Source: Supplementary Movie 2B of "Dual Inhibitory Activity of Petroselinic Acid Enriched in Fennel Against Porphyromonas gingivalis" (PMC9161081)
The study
The authors test extracts of edible plants on Porphyromonas gingivalis, a Gram-negative anaerobe linked to gum disease, and study how n-hexane-extracted fennel seed (HEF) acts on it.

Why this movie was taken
To watch the surface of single cells in fluid under HEF. P. gingivalis ATCC 33277 cells in PBS were immobilized on a glass slide; HEF (46 µg/mL) was delivered through a needle and spread by diffusion. Separate movies show the vehicle control (1% DMSO). This is high-speed atomic force microscopy: a scanning tip maps the surface, with no dye or fluorescent marker; grey level is presumably height (not stated). Single panel, 3,000 × 2,250 nm, about 9.4 nm per pixel. Images were taken at 0.1 fps (one per 10 s), played at 60 times speed; 209 frames. No clock is printed, and the exact frame of HEF addition is not given.

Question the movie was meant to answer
Do the shape, size or surface of the cells, or their surroundings, change during HEF treatment, and if so when and where?

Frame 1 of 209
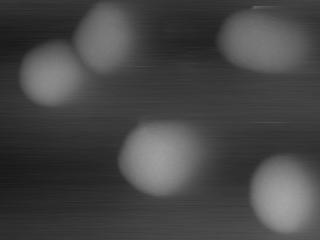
Five *Porphyromonas gingivalis* cells sit on glass in PBS, plump and apparently intact, each a smooth dome or short oval roughly 0.6 to 0.8 µm across, as expected for this non-motile coccobacillus. The Gram-negative envelope gives each cell its form: an inner membrane holds turgor, a thin peptidoglycan wall bears the load, and an outer membrane carries lipopolysaccharide, fimbriae and gingipain proteases. From other work, this species also sheds outer membrane vesicles, typically about 50 to 100 nm wide. In nutrient-free buffer exposed to air, this anaerobe probably grows little, so any large change would more likely reflect envelope damage than growth.

The experiment asks whether HEF disturbs that envelope. Hexane extracts lipophilic compounds, which could plausibly partition into the membranes, loosening them, causing leakage or provoking blebs.

At present the cell outlines are rounded and unbroken, with no resolved blebs, pits or collapse, and no discrete particles are clear on the glass between cells. The soft skirts on one side of each cell are probably the tip failing to track a steep descent, not shed material. Two cells touch, either as recent sisters or by chance settling. Since the time of HEF addition is unknown, this is a starting reference, not a proven untreated state.

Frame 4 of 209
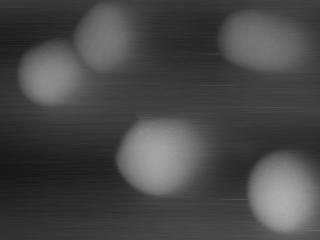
The five cells keep their shape over these 30 seconds, so their envelopes are still holding turgor and carrying the load. Every outline remains smooth and closed, without a resolved bleb, pit or collapse, and the touching pair stays in contact without separating or fusing.

The isolated cell at the field's edge and the central cell look slightly larger on one side, by roughly 20 to 40 nm. Most of this appears in the first 10 seconds and then levels off. Slight swelling is possible if lipophilic compounds have begun loosening the envelope, but I would not call it yet: these two cells gain apparent height while the upper cells lose a little, which fits a change in image levelling or tip tracking better than a shared response to HEF. Short streaks on the glass change position from scan to scan; they could be loose material brushing the tip or simply noise, and do not establish vesicle release.

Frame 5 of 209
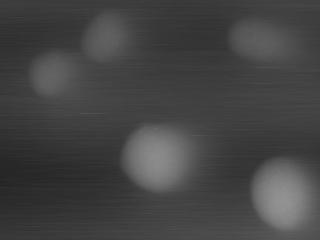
The cells probably have not changed as much as they seem to: within one 10-second scan all five look lower and narrower, yet each stays in place as a smooth, closed dome. The three upper cells lose most, roughly a quarter of their apparent width in the left member of the touching pair, and the lower two lose about a tenth to a sixth. That pair now shows a gap, but its cell centres barely move, so I would not call this separation.

True shrinkage of that size would mean losing about half the cell volume in seconds, more than a peptidoglycan-backed envelope would be expected to allow without wrinkling or collapse. The glass also loses height contrast, which suggests the tip is touching only the upper parts of the cells. HEF delivery could have disturbed the tip, but that is a guess. Rapid recovery would support this reading; persistent narrowing with the glass well tracked would favour real volume loss.

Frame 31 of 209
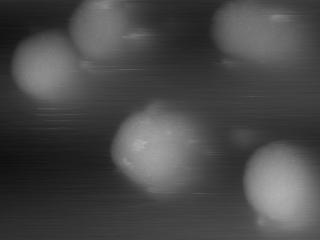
The cell surfaces are becoming rough with small particles while the cell bodies hold their shape. All five cells are broad again within 40 seconds and the pair's gap closes, which supports a tracking failure at frame 5 rather than real shrinkage.

The change builds gradually. The central cell first shows a tiny nub at its edge, then a bump on the opposite margin, and by now raised spots roughly 50 to 70 nm across, some clustered. Particles also appear on or beside the upper cells and under the cell at the field's edge, and a low mound persists on nearby glass. Their size and persistence on the central cell fit outer membrane blebs or vesicles, possibly provoked by lipophilic HEF components, but settling extract droplets or adhering debris could look the same. Streaked particles are probably loosely held and pushed by the tip.

From about frame 22, the cells gain a soft skirt in the same direction, suggesting a fouled tip rather than swelling. No cell has collapsed, so the load-bearing wall probably remains intact.

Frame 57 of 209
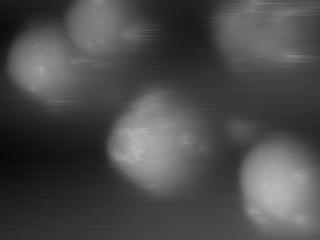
The far upper cell has just swollen and then probably burst. Until about frame 50 it stands at a steady height, close to that of its neighbour in the pair. Over the next 50 seconds it rises by roughly 30% against that neighbour and rounds from an oval toward a sphere, while the other cells hardly change. At frame 56, in a single scan, that gain is lost and the smooth dome becomes a streaked, uneven body, still so now. This fits an envelope that can no longer contain turgor: it balloons, then gives way. In E. coli attacked by complement, outer membrane damage is likewise followed by swelling, of 5 to 10%, just before the inner membrane fails [PMC11612287]. HEF is a plausible cause; a cell loosening from the glass and tipping upright is a less likely alternative.

Elsewhere surface material builds up. The central cell's cluster spreads into a rough patch about 300 nm across, and its edge nub broadens into a shoulder that makes it look pointed. The edge cell gains material along its base and spots on its flank; the left paired cell acquires small spots only late. Attached blebs and extract aggregates would both fit.

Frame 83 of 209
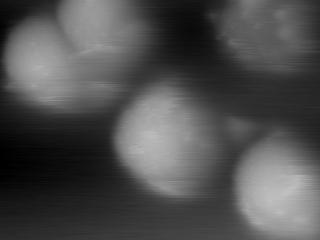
The far upper cell goes on to deflate after its swelling and sudden loss of form, which makes rupture the best reading. By frame 61 it stands at less than half the height it reached at frame 55, and a low body studded with nodules roughly 50 to 120 nm across replaces the blurred one. It stays the lowest and roughest cell for the rest of the interval, though its height creeps up slightly, while the other four remain tall. A breached wall and inner membrane would let contents escape and leave a deflated envelope carrying blebs or debris. HEF is a plausible cause, but the movie alone cannot prove it.

Streaky, soft material gathers beside the touching pair from about frame 66 and becomes a broad mound by now. It could be leaked contents, shed membrane or extract aggregates, and a blunted tip probably broadens it.

The central cell's rough patch fades and its pointed shoulder rounds off, mostly after frame 74. Material may have been lost or smoothed over, though late blurring also hides fine texture.

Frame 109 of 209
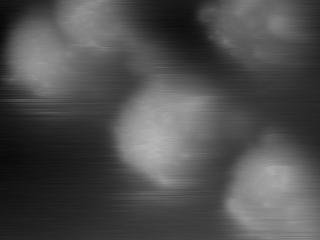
The edge cell now changes abruptly, in a milder version of what befell the far upper cell. Its flank and base streak under the tip by about frame 92, the dome blurs and spreads by 96, and at 99, in one scan, it reappears about 12% lower beside the unchanged central cell, with a nodular top. A bulge roughly 150 nm wide then stands out on its margin and persists. A softening envelope losing some turgor, with outer membrane blebbing, would fit; so would loosely held surface material being stripped off. HEF is a plausible cause, and the staggered timing suggests cells differ in exposure or resistance.

The right paired cell also roughens from frame 86, with a bright ridge on its upper margin and a nodule at its base, but keeps its bulk. The far upper cell remains the lowest, though its apparent height slowly rises, and one nodule and a marginal knob become more distinct.

The central cell stays tall but gains a lasting ridge on its shoulder from about frame 87. At frame 107 the pair's soft apron resolves within one scan into a separate band running to the central cell; so sudden a change suggests a cleaner tip rather than loss of material.

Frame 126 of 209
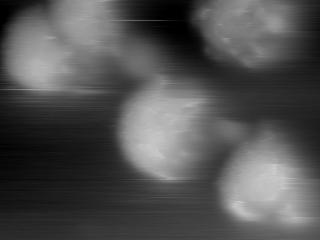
The edge cell has probably not lost turgor for good: over these roughly three minutes its dome regains the height of the central cell. Its envelope is still altered, because the marginal bulge persists and a second lobe becomes visible at its base as drift brings more of the cell into view. Local outer membrane bulging over a wall that still bears load would fit, though adhering extract could look similar.

The far upper cell stays rough and lumpy, but it too gains apparent height, from about three quarters of its paired neighbour's height to more than four fifths. A ruptured envelope does not rebuild turgor, so the remnant may be filling out with softened membrane, retained contents or deposited extract. Part of the gain may be tracking, because the tip sharpens over these scans and all the cells gain contrast.

The mound between the central and edge cells reappears at frame 122 and is distinct by 126, about 250 nm across. It lies where a mound has sat since about frame 16, so blur probably hid it rather than new material collecting. The band from the pair to the central cell also persists. The central cell and the pair remain full.

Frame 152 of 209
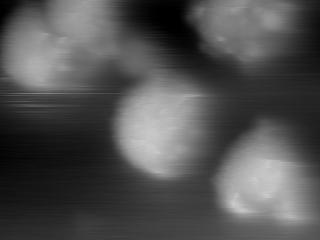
The standing cells hold their form over these four minutes, while one long-standing deposit is suddenly lost. The mound between the central and edge cells is plain through frame 129 and gone at 130, within a single scan, and it stays absent. Having sat there for about 19 minutes, it probably detached or was swept away by the tip, as expected of shed membrane, leaked contents or an extract aggregate rather than part of either cell. The band between the pair and the central cell persists, so it is better anchored.

The central cell remains full and keeps its shoulder ridge, with no new blebs. The edge cell also stays tall with its marginal bulge and basal lobe, consistent with local envelope deformation over a wall that still bears load. The far upper cell keeps its lumpy, nodular surface but is no longer deflated: its apparent height holds at the level it had regained, so the lasting sign of its rupture is the disrupted surface rather than low height.

Streaks beside the pair recur without lasting loss of shape, so they suggest loose material or poor tracking, not lysis. Damage by HEF, if that is the cause, is not visibly spreading to more cells here.

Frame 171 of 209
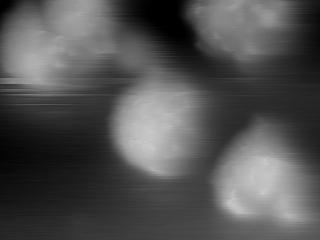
The system has largely settled into a split state over these roughly three minutes: one cell with a lastingly disrupted surface and four that still hold their form. No further cell fails. The far upper cell keeps its regained height without change, and from about frame 156 a soft knob begins to protrude from its lower margin, perhaps membrane bulging from a weakened envelope or debris settling against it. The central cell stays full, and the edge cell keeps its marginal bulge and basal lobe without enlarging them, so any local outer membrane deformation has probably stabilized.

One small bright nodule on the far upper cell fades after about frame 158, while its larger side knob remains. It may have detached or flattened, but the ridges on the central and edge cells also soften, so a blunter tip could explain this.

Streaking recurs at the same lower margin of the touching pair's left cell, varying from scan to scan. That fixed location suggests soft, tethered material there, perhaps shed membrane or extract, or a steep edge the tip tracks poorly. The cell itself stays in place and full, and the band between the pair and the central cell persists.

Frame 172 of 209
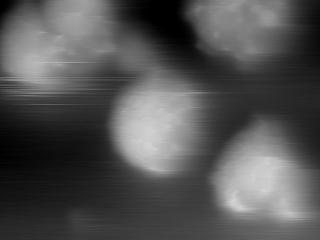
The cells do not visibly change in these 10 seconds: the four full cells keep their domes and the far upper cell keeps its lumpy body, so the split state holds. The central and edge cells gain about 6% in apparent height together, but a shift shared within one scan, along with a slight drift of their lower margins, is better read as levelling or tracking than as swelling. The edge cell's marginal bulge and basal lobe keep their form, as expected of stable envelope deformation or firmly adhering material.

On the far upper cell, a small nodule stands out a little more clearly than in the last scan. If it is the one that faded after frame 158, tip sharpness rather than detachment would explain that fading, though one scan cannot settle it. The streaks at the left cell's lower margin shift again while the cell stays in place, so they still give no evidence of lysis. A faint patch on the glass, detectable on and off since about frame 133, is a little clearer now but still too indistinct to call shed material.

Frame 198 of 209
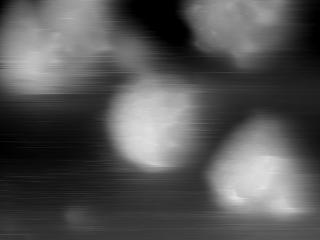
The four standing cells still hold their form over these roughly four minutes, so their walls probably keep bearing load, while material becomes established on the glass away from them. The faint patch is distinct by frame 176 and stays in place through the current frame as a low mound about 200 nm across. It is larger than a typical single vesicle, so clustered vesicles, membrane debris or an extract aggregate are all possible. No cell is seen releasing it.

The far upper cell keeps both its regained height and its rough surface, and the soft knob on its lower margin becomes distinct, roughly 120 nm wide. Its small nodule stays visible, which favours tip sharpness over detachment for the earlier fading, and its side knob persists.

In the current frame, streaking spreads from the left paired cell's lower margin up across its body. Softening is possible, since the edge cell blurred before it dropped, but that cell then recovered, so one scan does not show lysis. Slight brightening of the central and edge cells does not establish swelling.

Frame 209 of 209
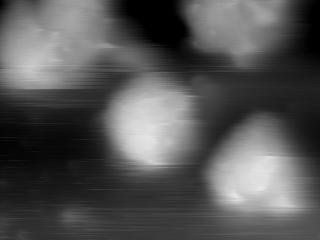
The four standing cells reach the end of the movie, about two minutes on, still full, while loose material keeps appearing around them. The left paired cell did not go on to fail: its streaking stays confined to its lower part, the upper surface is resolved again, and its lower edge shifts from scan to scan, which favours poor tracking or soft tethered material over lysis.

A faint mound roughly 200 to 250 nm across becomes distinct beside the central cell by frame 205, on the flank facing the far upper cell, and remains to the end. The central cell shows no matching loss of height, so shed membrane, drifting debris or a settling extract aggregate are all possible. A small bright point also recurs from about frame 201 where the right paired cell meets its mound, probably an attached particle or bleb.

The far upper cell ends with its nodules and knobs but with nearly the height, relative to its paired neighbour, that it had before it swelled and burst. Overall, damage is uneven: one probable rupture, with surface changes on the others. Cells in the paper's vehicle-control movies stay smooth and none bursts, so HEF is the likely cause.

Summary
*P. gingivalis* keeps its shape because turgor is borne by a thin wall beneath an outer membrane that can bleb or shed vesicles. All five cells began smooth and domed. From about 3 min (frame 20), small particles roughened the central cell and appeared beside others. By 9 min (frame 57), the central cell's rough patch had spread and its outline was pointed; both later softened.

The main event is in the far upper cell. Steady until about 8 min 20 s (frame 50), it gained roughly 30% in height in 50 s and rounded up, then lost its smooth dome in one scan (frame 56). By frame 61 it was below half its peak height and studded with nodules. Rupture is the best reading. Its apparent height then crept back, nearly to its earlier level relative to its paired neighbour, but its surface stayed lumpy. The edge cell blurred, dropped about 12% in one scan at 16 min (frame 99), regained its height by 21 min, and kept a marginal bulge and basal lobe. Four cells stayed full to 34 min 40 s, while loose material accumulated around them.

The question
Largely yes. Surfaces clearly change: particles appear on the central cell from about frame 20, and the far upper cell swells, bursts and becomes nodular (compare frames 48, 55 and 61). Shape also changes locally in the edge cell (frames 98, 99, 171). Size changes convincingly only in the far upper cell's brief swelling and deflation; slower changes in apparent height and width are unreliable, because the control cells' relative heights also wander slowly. The surroundings change too, with mounds between the central and edge cells from about frame 16, beside the pair from about 66, on the glass by 176, and beside the central cell by 205. In the two vehicle-control movies, of about 31 and 20 min, cells stay smooth and none bursts, while the other HEF area also roughens. This supports HEF as the cause, although its arrival time is unknown and only a few cells are seen.

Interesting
1. The far upper cell swells before it fails. In E. coli, outer membrane damage by complement also leads to swelling, of 5 to 10%, before the inner membrane gives way, whereas the peptide melittin kills without significant swelling [PMC11612287]. HEF may therefore weaken the envelope mechanically before lysis. I am confident of the swelling and sudden loss, less so of the mechanism; tipping of a loosened cell is not excluded. Simultaneous AFM and a membrane-permeability dye would test it.

2. The burst cell's remnant slowly regains apparent height without regaining a smooth surface. Softened membrane, retained contents or deposited extract could fill it out, but tip changes may contribute. My confidence is moderate for the gain, low for its cause. Stiffness maps would separate a soft remnant from a turgid cell.

3. Neighbours respond at different times and degrees: one bursts, one drops and recovers, others only roughen. This could reflect envelope state or uneven HEF diffusion. Deposits differ too: a band between the pair and the central cell persists, while a mound near the edge cell, present for about 19 min, vanished in one scan. Imaging many cells with a tracer marking HEF arrival, and HEF on bare glass, would help explain both.

